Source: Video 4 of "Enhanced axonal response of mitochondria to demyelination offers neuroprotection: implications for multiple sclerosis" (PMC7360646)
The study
The authors ask how mitochondria in neurons and their axons behave when myelin is lost, using mouse cerebellar slices, cultured dorsal root ganglion neurons, mice and human autopsy tissue.

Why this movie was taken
It appears to be one of five examples of myelinated axons (the control, as opposed to lysolecithin-demyelinated axons) in live cerebellar slices from C57BL/6 mouse pups. A lentivirus labels Purkinje cell mitochondria with mEOS2, a protein that a 405 nm laser converts from green to red. Mitochondria in the most proximal 50 µm of the axon were converted just before filming, so red marks mitochondria already there and green marks unconverted mEOS2; yellow is overlap. Single panel: an axon segment lying horizontally, cell body side to the left, so anterograde is left to right. About 85 µm was imaged as a confocal stack once a minute for 20 min (21 frames). No scale bar or clock.

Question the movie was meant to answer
Do mitochondria move within or into this axon segment, and if so how many, in which direction and how fast?

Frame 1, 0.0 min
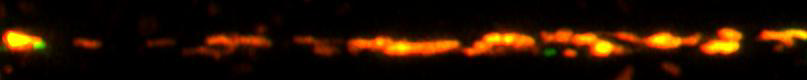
This is the proximal axon of a living Purkinje cell from the myelinated control group. mEOS2 shows only its mitochondria, so neither membrane nor myelin can be seen, and the first 15-20 µm from a Purkinje soma is normally a bare initial segment (PMC4338753). These organelles make ATP, much of it for the sodium pumps that restore ion gradients after firing, and they buffer calcium. From other work, kinesin-1 carries mitochondria away from the soma along microtubules and dynein carries them back. Most are docked in many axons, but in cultured Purkinje axons about two thirds were motile, in both directions (PMC4551771). Photoconversion helps separate residents from newcomers: an almost purely unconverted mitochondrion that moves in probably came from outside the converted stretch, whereas a converted one could have come from any part of it.

At the start, the residents dominate. Converted mitochondria lie end to end along the axon's axis, many elongated and some probably several organelles unresolved from one another. They are sparser toward the soma, apart from a bright cluster at that edge, and denser distally. Many also retain unconverted signal, most likely from incomplete conversion, so overlap alone does not mean arrival or fusion. Two small mitochondria appear almost purely unconverted, one beside the soma-side cluster and one in the distal half. They may be recent arrivals or may have escaped conversion; only displacement in later frames can show whether they are moving, and which way.

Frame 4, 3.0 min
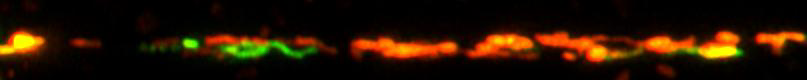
Unconverted mitochondria are entering the converted stretch from the soma side and travelling anterograde, probably hauled by kinesin-1. A group of them, absent at the start, lies just past the soma-side cluster by 1 min; the small unconverted one that sat beside that cluster is gone and may have joined it. Assuming an 85 µm field, the group's front advances about 8 µm in the next minute and 4 µm in the one after. The jump into place during the first minute implies about 0.27 µm/s, or more if they began beyond that cluster. They then diverge: the elongated ones slide along the residents, while one compact mitochondrion almost stops, as if pausing or docking. A small follower lies behind them at 2 min, and the faint dotted trail at 3 min is probably that moving organelle caught in successive slices, not fragmentation.

The residents barely shift, so the newcomers pass alongside a stationary population. At 2-3 min a doubly labelled mitochondrion also slides in from the soma-side edge, so partly converted mitochondria arrive too. The small unconverted mitochondrion in the distal half is gone by 1 min, so it was probably mobile. Unconverted signal then appears beside the distal cluster, but a link cannot be proven at this interval.

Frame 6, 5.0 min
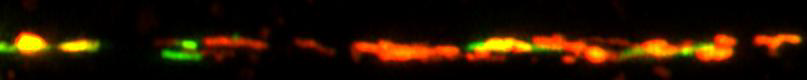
Anterograde delivery continues past the residents and becomes faster. The elongated unconverted mitochondria that had been sliding along the proximal residents lie over the first two thirds of the middle cluster at 4 min and reach the next one by 5 min, covering about 12-14 µm each minute (0.2 µm/s), up from 4-8 µm. Unconverted signal in the middle cluster roughly doubles at 4 min and is back at its earlier level at 5 min, so they passed alongside without detectable matrix mixing, which argues against full fusion there.

Another unconverted mitochondrion moves beyond the distal cluster at 4 min and is gone at 5 min, probably exported down the axon. The compact one remains halted, either paused or docked. A new one lies beside it at 5 min; if it came from the soma-side edge, it travelled at roughly 0.3 µm/s. The doubly labelled mitochondrion that had slid in from the soma side now emerges beyond the soma-side cluster and advances about 4 µm. It carries far more converted signal than the faint small resident lying there, so it is a separate, partly converted organelle on the move. Fresh unconverted signal in the distal cluster cannot be traced to a source.

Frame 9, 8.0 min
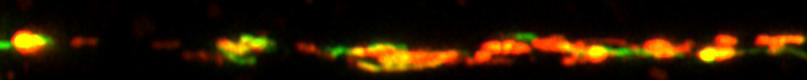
Anterograde traffic continues in successive waves, and it includes converted material. The doubly labelled mitochondrion, or one much like it, covers about 11 µm each minute (0.19 µm/s): it is at the near end of the first resident group at 6 min, between that group and the middle cluster at 7 min, and inside the middle cluster by 8 min. Converted signal follows it at each step, while the small resident it left behind is unchanged, so this is a mobilised organelle and not a newcomer lying over a resident. The first group also keeps extra signal of both forms, so a second stop or partial exchange there is possible.

The compact unconverted mitochondrion was only pausing. A compact patch lies about 1 µm further on at 6 min, and by 8 min only faint converted residents remain in that sparse stretch; what released it is not visible. Another unconverted streak enters past the soma-side cluster at 6 min. Newcomers lie at both ends of the middle cluster at 7 min and over its proximal half at 8 min. Further along, the earlier wave's front advances about 8 µm between 5 and 6 min, and the residents it uncovers return to their earlier appearance, so passage without detectable mixing fits there. A thin unconverted streak beyond the distal cluster at 8 min suggests further export, although its source is unresolved. Most residents stay put.

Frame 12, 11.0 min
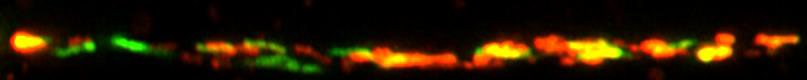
Another wave of unconverted mitochondria enters from the soma side, so delivery is continuing. One waiting at that edge at 8 min has apparently passed the bright cluster by 9 min. At 10 min several newcomers lie along the sparse proximal stretch, the leading one at the first elongated resident, about 15 µm ahead of the previous front (0.25 µm/s if it is the same organelle). The long, dim streak behind it becomes a short, bright mitochondrion at 11 min: probably a fast mover smeared during the stack that then paused, although a follower could have replaced it.

Farther along, newcomers do not all pass straight through. Most of the middle cluster returns to its earlier appearance at 10 min, but one spot in it stays brighter in unconverted signal than before. The next cluster nearly doubles its unconverted signal at 9 min and holds it to 11 min, and the cluster beyond gains both forms by 11 min. Some travellers have therefore halted among the residents or shared matrix with them; these frames cannot tell which. Some near the first resident also barely advance from 9 to 10 min, so travel remains stop-and-go, perhaps from intermittent motor engagement or crowding. The thin distal streak persists at 9 min before vanishing, so its export was not immediate. I see no clear retrograde run, and most residents stay in place.

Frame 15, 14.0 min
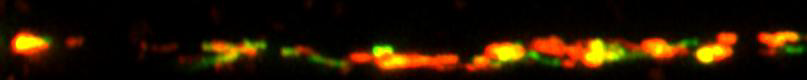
Anterograde delivery continues, and one bright unconverted mitochondrion can now be followed with reasonable confidence. Any pause after its arrival in the sparse proximal stretch was brief: it apparently covers about 15 µm by 12 min (0.25 µm/s), then only 5-7 µm in each of the next two minutes, reaching the middle cluster as a compact body. It slows where residents crowd the axon, consistent with intermittent motor engagement or obstruction, but the frames cannot separate these. Its still distinct unconverted signal argues against complete matrix mixing so far.

Behind it, the dimmer newcomers beyond the soma-side cluster barely advance until 13 min, then vanish as unconverted signal appears beneath the first elongated resident, roughly 12 µm ahead if these are the same organelles. Past the middle cluster, the next two clusters keep the extra unconverted signal they gained by 11 min, so mitochondria that had run this far are now halted for minutes, or have partly mixed with residents. At the distal end, a faint streak reaches past the last residents at 13 min, and a small unconverted mitochondrion lies there at 14 min, probably in transit out of the segment. Most residents stay in place, with no clear retrograde run.

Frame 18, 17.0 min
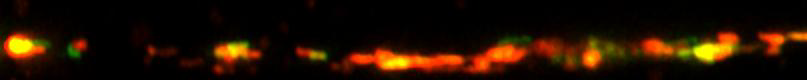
Anterograde delivery continues, and mitochondria that had halted move again. The bright unconverted mitochondrion has left the middle cluster by 15 min, and one of similar brightness lies under the next clusters, about 15 µm further (roughly 0.25 µm/s if it is the same one). It may instead be a dimmer mitochondrion already near there at 14 min. The extra unconverted signal that the next cluster had held since 9 min drains away at 15-16 min while its converted signal hardly changes, so most of what had gathered there was halted travellers and not matrix mixed into residents. The spot in the middle cluster keeps its extra signal, so docking or partial exchange remains possible there. A thinner follower probably takes the same route, from the near end of the middle cluster at 15 min to its far end at 16 and the next cluster at 17, covering about 10 µm and then 7 µm.

Behind them, an unconverted mitochondrion seems to overtake a small resident, lying on its soma side at 16 min and its distal side at 17. Another newcomer appears just past the soma-side cluster at 17 min, so supply persists. A long unconverted streak at the distal end at 15 min is gone by 16, consistent with export.

One stretch of residents in the distal half dims and blurs from 16 min while those on either side stay bright, which suggests that this part of the axon is leaving the imaged depth rather than losing mitochondria. I see no clear retrograde run.

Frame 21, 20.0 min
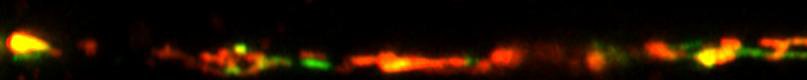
Anterograde delivery continues to the end, and the newcomer just past the soma-side cluster accelerates. If it is one organelle throughout, it covers about 3 µm by 18 min, 7 µm by 19, then 15 µm by 20 (0.25 µm/s), crossing the first resident group. It looks like a long streak at 19 min and a compact body at 20, probably because motion stretched it. Another unconverted mitochondrion appears at the soma-side edge at 19 min.

At the distal end, an unconverted mitochondrion emerges past the last bright cluster at 18 min and extends along the outermost residents to the edge by 20. Overlap there peaks at 19 min and then fades, which fits passage better than matrix mixing.

The first resident group is being remodelled. A thin converted strand reaches from it toward the next group at 18 min and is gone at 19, when another reaches back toward the soma; by 20 min the group is looser and carries about a quarter more converted signal. Residents may be extending tubules or being tugged by motors, or a small neighbour may have joined them. Of the dimmed distal residents, the outer ones partly recover while the middle of that stretch keeps fading and broadening, still best explained by the axon leaving the imaged depth. Across 20 min, clear runs were anterograde, intermittent and up to about 0.25-0.3 µm/s.

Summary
This Purkinje axon holds a mostly stationary mitochondrial population and lets others travel among it. Stationary mitochondria probably supply local ATP and calcium buffering, while the travellers, presumably carried on microtubules by kinesin, can redistribute that capacity. At 0 min, converted residents occupy nearly the whole segment. By 1 min, unconverted newcomers lie past the soma-side cluster, and by 5 min their front has passed the middle residents. A doubly labelled mitochondrion enters at 2-3 min and probably reaches the middle cluster by 8 min. Further waves enter around 6, 9-10 and 17-19 min. Runs alternate with pauses: one compact newcomer waits several minutes and moves on between 5 and 8 min, and a bright one runs at 11-12 min, slows, and leaves the middle cluster by 15 min. Some residents regain their earlier appearance once newcomers pass, but others hold extra unconverted signal for minutes: the cluster after the middle one from 9 to 15 min, and one middle-cluster spot from 8-9 min to the end. Unconverted mitochondria beyond the distal residents, including at 18-20 min, suggest export. Most residents stay near their sites, although the first group loosens by 20 min and a distal stretch blurs, probably as it leaves the imaged depth.

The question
The movie answers this partly. Unconverted mitochondria clearly enter from the soma side and move anterograde (0-6, 8-12 and 17-20 min). I estimate eight to ten entries, but overlap, merging and one-minute sampling prevent an exact count. Runs cover roughly 3-15 µm per minute, up to about 0.25-0.3 µm/s, including slow steps and pauses, close to the 0.30 µm/s average reported in resting mouse saphenous axons (PMC3876979). These speeds assume an 85 µm field and correct matching, and they average over hidden stops. Converted residents fill the whole field although only 50 µm was said to be converted; if the field is nearer 50 µm, every speed falls by about 40%. I saw no clear retrograde run. That is one-sided compared with cultured Purkinje axons, where about 36% of mitochondria moved anterograde and 33% retrograde (PMC4551771). Another axon in this series shows a mitochondrion travelling the opposite way, so such runs can be seen, but brief, dim or fully converted ones could be missed here. One control axon cannot show what demyelination changes.

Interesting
First, newcomers may pass, halt beside or partly mix with residents. The middle cluster returns to its earlier level at 5 min, and the next cluster loses its extra unconverted signal at 15-16 min, which favours passing and halting. The lasting middle-cluster spot could be docking or partial exchange; the converted signal there is too bright to decide. In fly axons, bleached stationary mitochondria regained signal abruptly as moving ones passed (PMC4705540). I am moderately sure that complete mixing is rare here. Faster, higher-resolution imaging with a photoactivatable matrix protein would test it.

Second, newcomers often slow or stop beside residents, as at 12-14 min and in the clusters beyond the middle one from 9 to 15 min. Crowding, tethering or local calcium could cause this. My confidence is low to moderate, because pauses also occur in sparse stretches. Mapping pauses against resident density, with calcium imaging or syntaphilin loss, would separate these.

Third, converted mitochondria are mobile too. The doubly labelled one carries its own converted signal at every step from 4 to 7 min and leaves the small resident near its path unchanged, so I am fairly confident it moved. Because it slid in from the soma-side edge, it probably came from converted axon nearer the soma, so counting only unconverted arrivals would underestimate traffic. Whether residents in view are mobilised is less certain: the first group sends out thin converted strands and loosens at 18-20 min. Converting single residents and tracking them every few seconds would decide.

